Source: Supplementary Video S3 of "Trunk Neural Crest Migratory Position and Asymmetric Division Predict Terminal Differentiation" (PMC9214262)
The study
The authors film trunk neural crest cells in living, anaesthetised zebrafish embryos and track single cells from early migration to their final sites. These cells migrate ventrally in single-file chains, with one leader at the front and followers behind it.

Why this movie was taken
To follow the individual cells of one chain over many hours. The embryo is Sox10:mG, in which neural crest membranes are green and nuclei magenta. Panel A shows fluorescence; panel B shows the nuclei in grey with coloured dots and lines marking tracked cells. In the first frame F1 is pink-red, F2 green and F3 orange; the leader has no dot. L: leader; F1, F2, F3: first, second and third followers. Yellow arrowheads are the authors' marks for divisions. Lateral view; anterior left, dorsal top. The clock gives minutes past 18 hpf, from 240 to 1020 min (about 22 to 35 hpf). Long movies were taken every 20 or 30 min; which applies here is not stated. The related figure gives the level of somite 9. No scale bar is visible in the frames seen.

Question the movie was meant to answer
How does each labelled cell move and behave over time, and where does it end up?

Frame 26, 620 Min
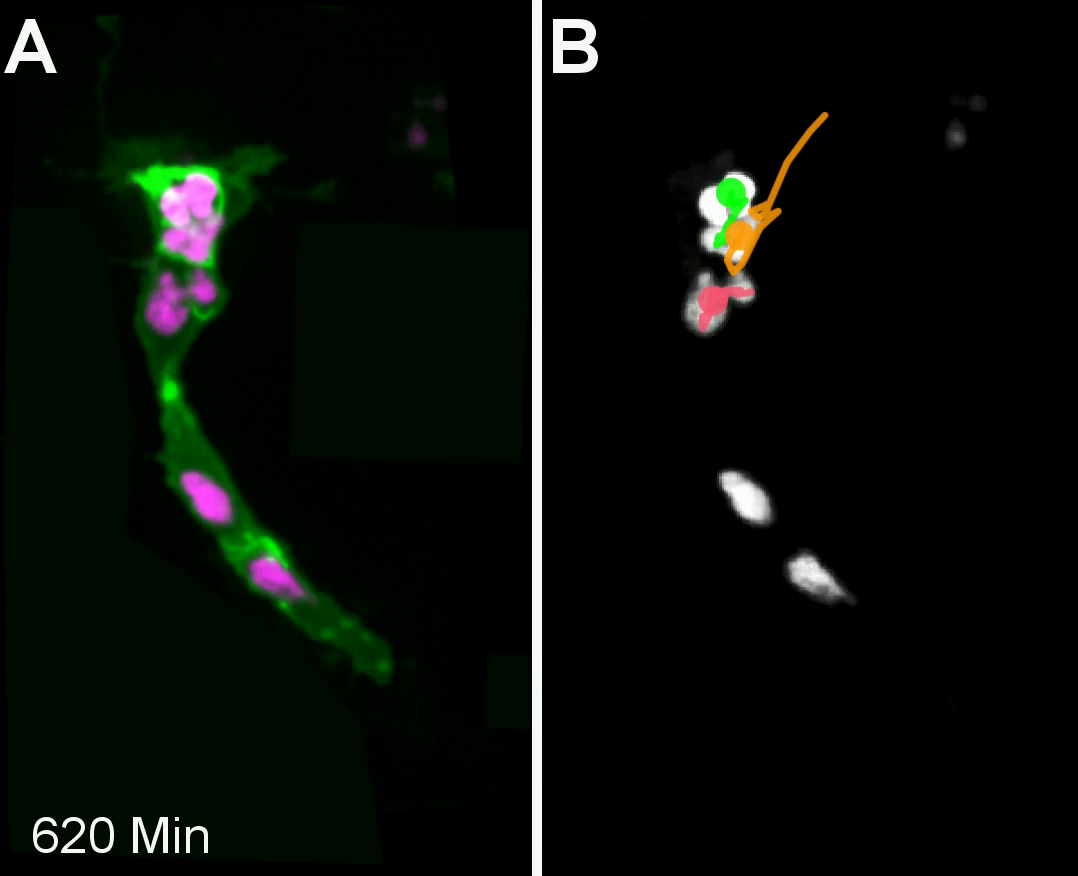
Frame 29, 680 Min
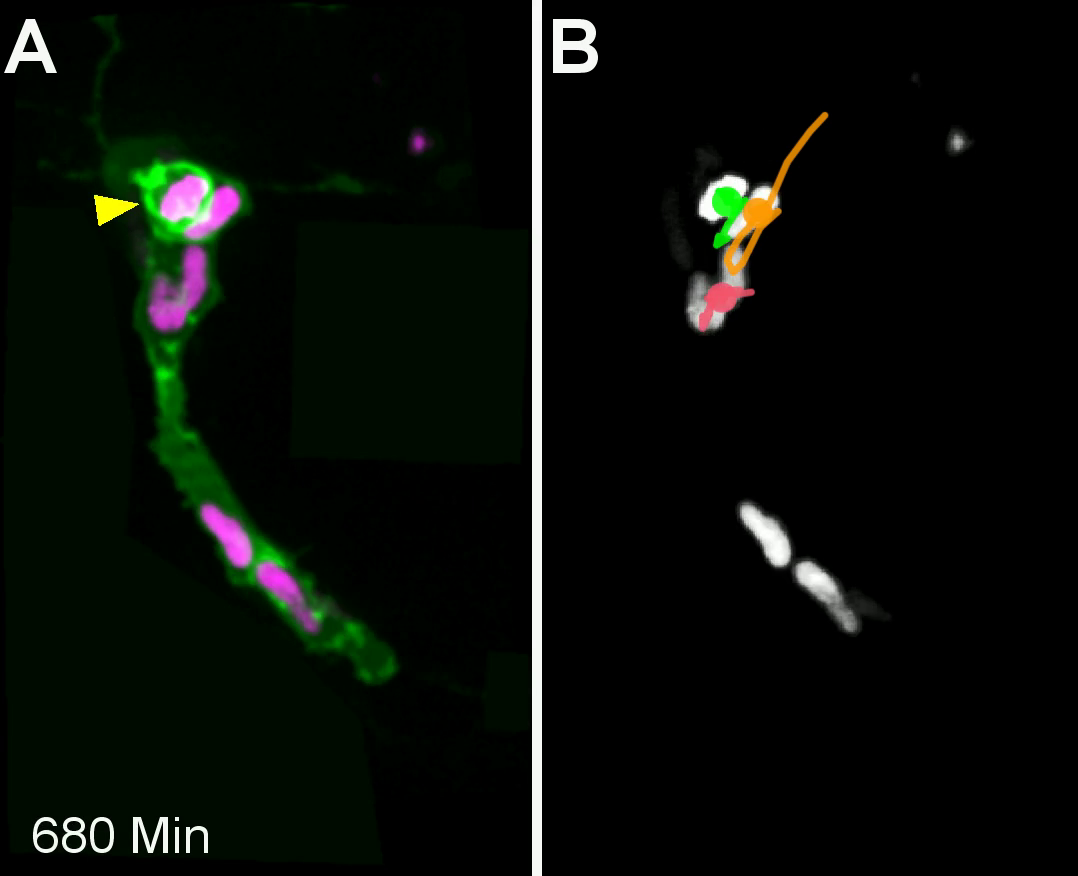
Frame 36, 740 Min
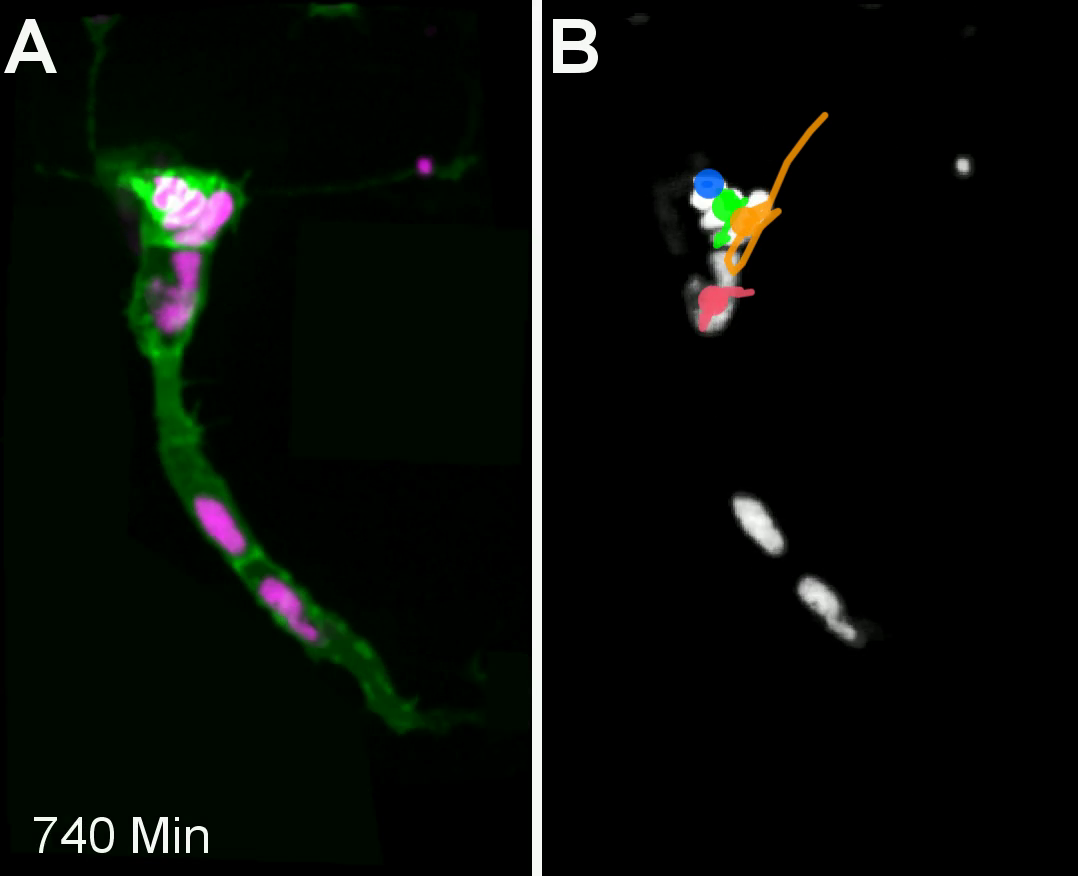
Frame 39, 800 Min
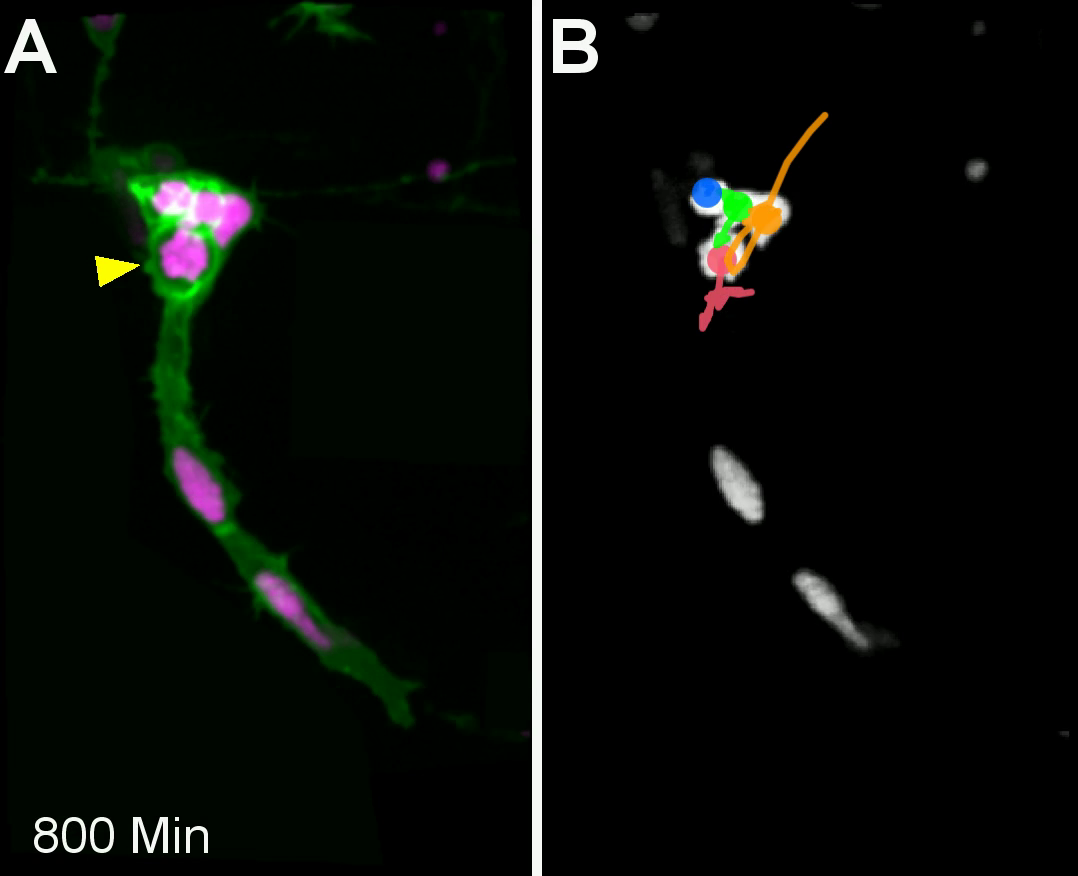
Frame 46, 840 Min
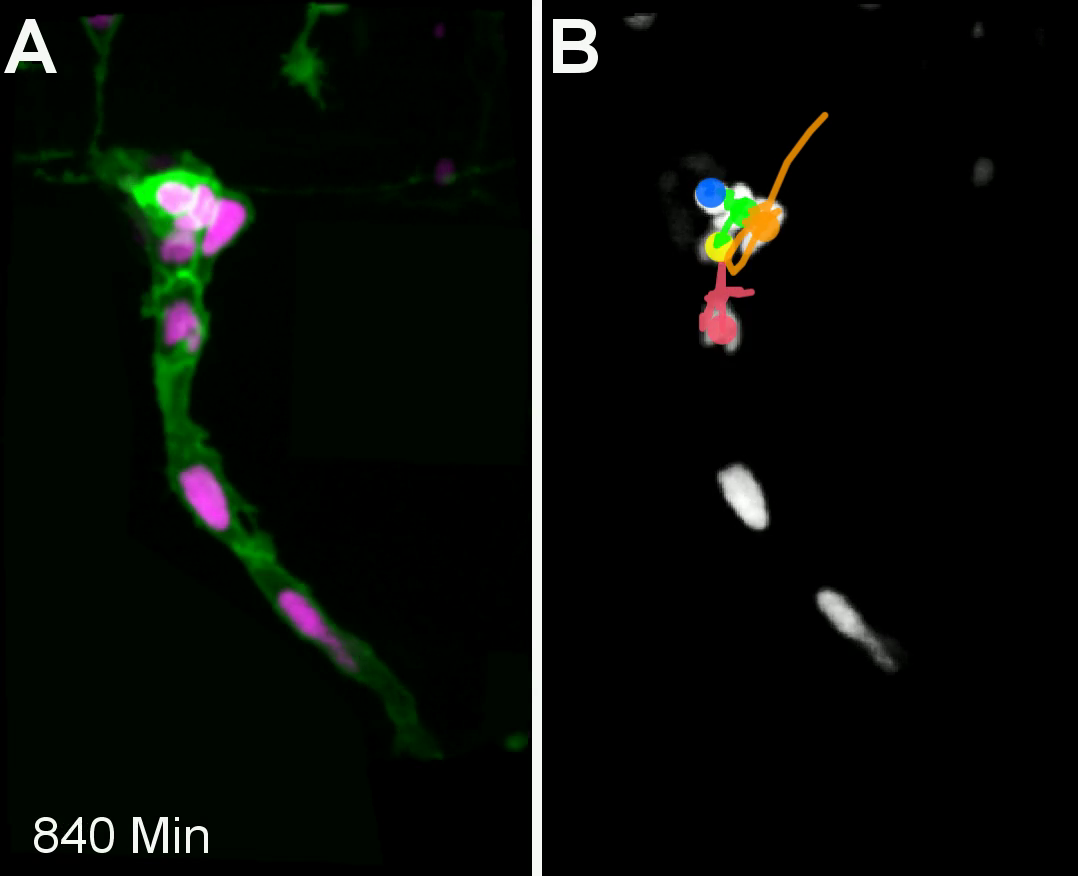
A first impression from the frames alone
Retreat passes one cell forward along the chain but not two. Seen: as F1's nucleus slides dorsally between 740 and 780 min, the leader's dorsal daughter's nucleus slips back in the same interval by a similar distance. The ventral daughter's nucleus holds its level. Only one cell retreating with F1 argues against simple stage drift. Inference: the F1 contact may transmit pull, while the front sister is anchored or the sister contact yields. Contact signalling rather than force is an alternative.

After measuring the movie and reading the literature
Rear leader daughter slips back as follower rounds
In one zebrafish neural crest chain, the rear daughter of the leader shifted back as the cell behind it rounded up to divide, while the front daughter's nucleus stayed put; whether the first movement caused the second is untested, and the rear daughter also slipped back at other times when that cell's nucleus hardly moved.

A trunk neural crest leader divides into a front (LD) and a rear (LP) daughter, with follower F1 behind. The first reader saw F1 and LP go back together between 740 and 780 min while LD held, and suggested that F1's pull passes one cell forward.

What is missing comes first. This is one event in one chain. No other movie holds a second F1-LP pair at F1's rounding, nothing was ablated, and 20-minute frames cannot order the movements. The cause is untested.

What is seen is sound. LP's nucleus goes back 39 px, roughly 5-6 um, in three distinct frames and at every threshold. LD's nucleus shifts 2 px net, and cluster top and speck stay nearly level, so whole-frame drift is excluded. F1's lower nuclear edge retreats 57 px, part of it the change from long to round before division.

I first read this as LP's nucleus shuttling inside a lengthening cell with a fixed sister contact. A direct test went against that. The bright membrane at the sister boundary moved back 29 px, as did the mark taken as the F1-LP contact (38 px), and the gap between the sister nuclei opened from 35 to 60 px. LP thus appears to have moved as a unit while LD's rear stretched. The contacts are inferred from bright membrane, not traced outlines.

That leaves a pull possible, but the link to F1 is thin. Of three LP slips, F1's nuclear edge clearly retreats in one. The r=0.54 between their steps drops to 0.16 before 740 min. In Video 1, LP slips while the cell behind is still in 2 of 2 readable cases, and when LP itself rounds and goes back, LD does not follow. Against this, the F1-LP mark moves dorsally in all three slips, so F1's cell body may be involved even when its nucleus is still, and LP advances again as F1's daughter descends. Samples of 11 to 14 steps cannot exclude coupling.

The source paper already reports that proximal daughters retract dorsally after division and distal ones do not, n=25. A sister paper shows that a leader turns back when a follower is lost. What is left as new is the coincidence with F1's rounding. I put LP's own retraction at about 50%, a pull from F1 at 28%, signalling or space-filling at 17%, and local strain or artefact at 5%. Five-minute movies of F1 rounding beside LP, with mosaic membranes and a somite landmark, would separate them.

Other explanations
1. Mechanical pull from F1, LD held and its rear stretched (about 28%). For: LP appears to move as a unit, both marks and nucleus back about 30-40 px, LP-LD gap 35 -> 60 px. Against: one event; no order at 20-min steps (one-step lags r=-0.14 and -0.24); no transfer in Video 1 LP -> LD (0 of 1), and F1 stays level around the marked F2 division (centroid 293-295), though F2 was not shown to retreat, so that is a weak test.
2. Contact signalling or LP filling space left by F1 (about 17%): same evidence; not separable here.
3. Local tissue strain or artefact (about 5%): cluster top, speck and LD are nearly still in y; the measures agree across thresholds and panels. LP-LD correlation of 0.48 outside the event hints at some shared motion, seen also at 680-720 (LP -19, LD -11).
Why LD's nucleus stays: an anchor, a yielding sister contact and LD's own forward drive are all possible.

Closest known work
PMC9214262 (source, opened) is nearest: same cell types and same sister difference, LP retracts dorsally and LD does not, as a population measure. Left as new: only the coincidence of one LP slip with F1's rounding, and the apparent shift of both LP contacts; one event.
PMC4893160 (opened, passages): trunk crest cells stall before dividing; after a follower is ablated the leader repolarises backward and pauses until contact is restored. Contact dependence is known; a rounding follower drawing back its neighbour is not described in the passages read.
PMC9129880 (opened, passages): same chains, cell cycle and identity; nothing on this in the passages read.
PMC3367809 and PMC7342018: search abstracts only; a chain-persistence model and mitotic nuclear movement in an epithelium.

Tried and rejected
Nuclear shuttling with a fixed sister contact: my first reading, judged by eye; rejected for 740-780 by a check. The first automatic sister-contact trace already showed 338 -> 306 and I had set it aside as noisy. F1-LP mark: brightest membrane in the stalk, not a traced outline; it is not smooth (393 -> 356 -> 389 at 620-660) and the narrowest point stays near y 375-415 for most of 600-780, so the contact position is uncertain. F1 dot at 780-800 rejected (overlaid). Video 4 rejected as a test. In Video 1 the fourth LP step (frames 46-47) had no usable neighbour reading; during the 20-22 slip the upper follower daughter moves dorsally too (193 -> 177, then merged), although the cell between stays at 263.

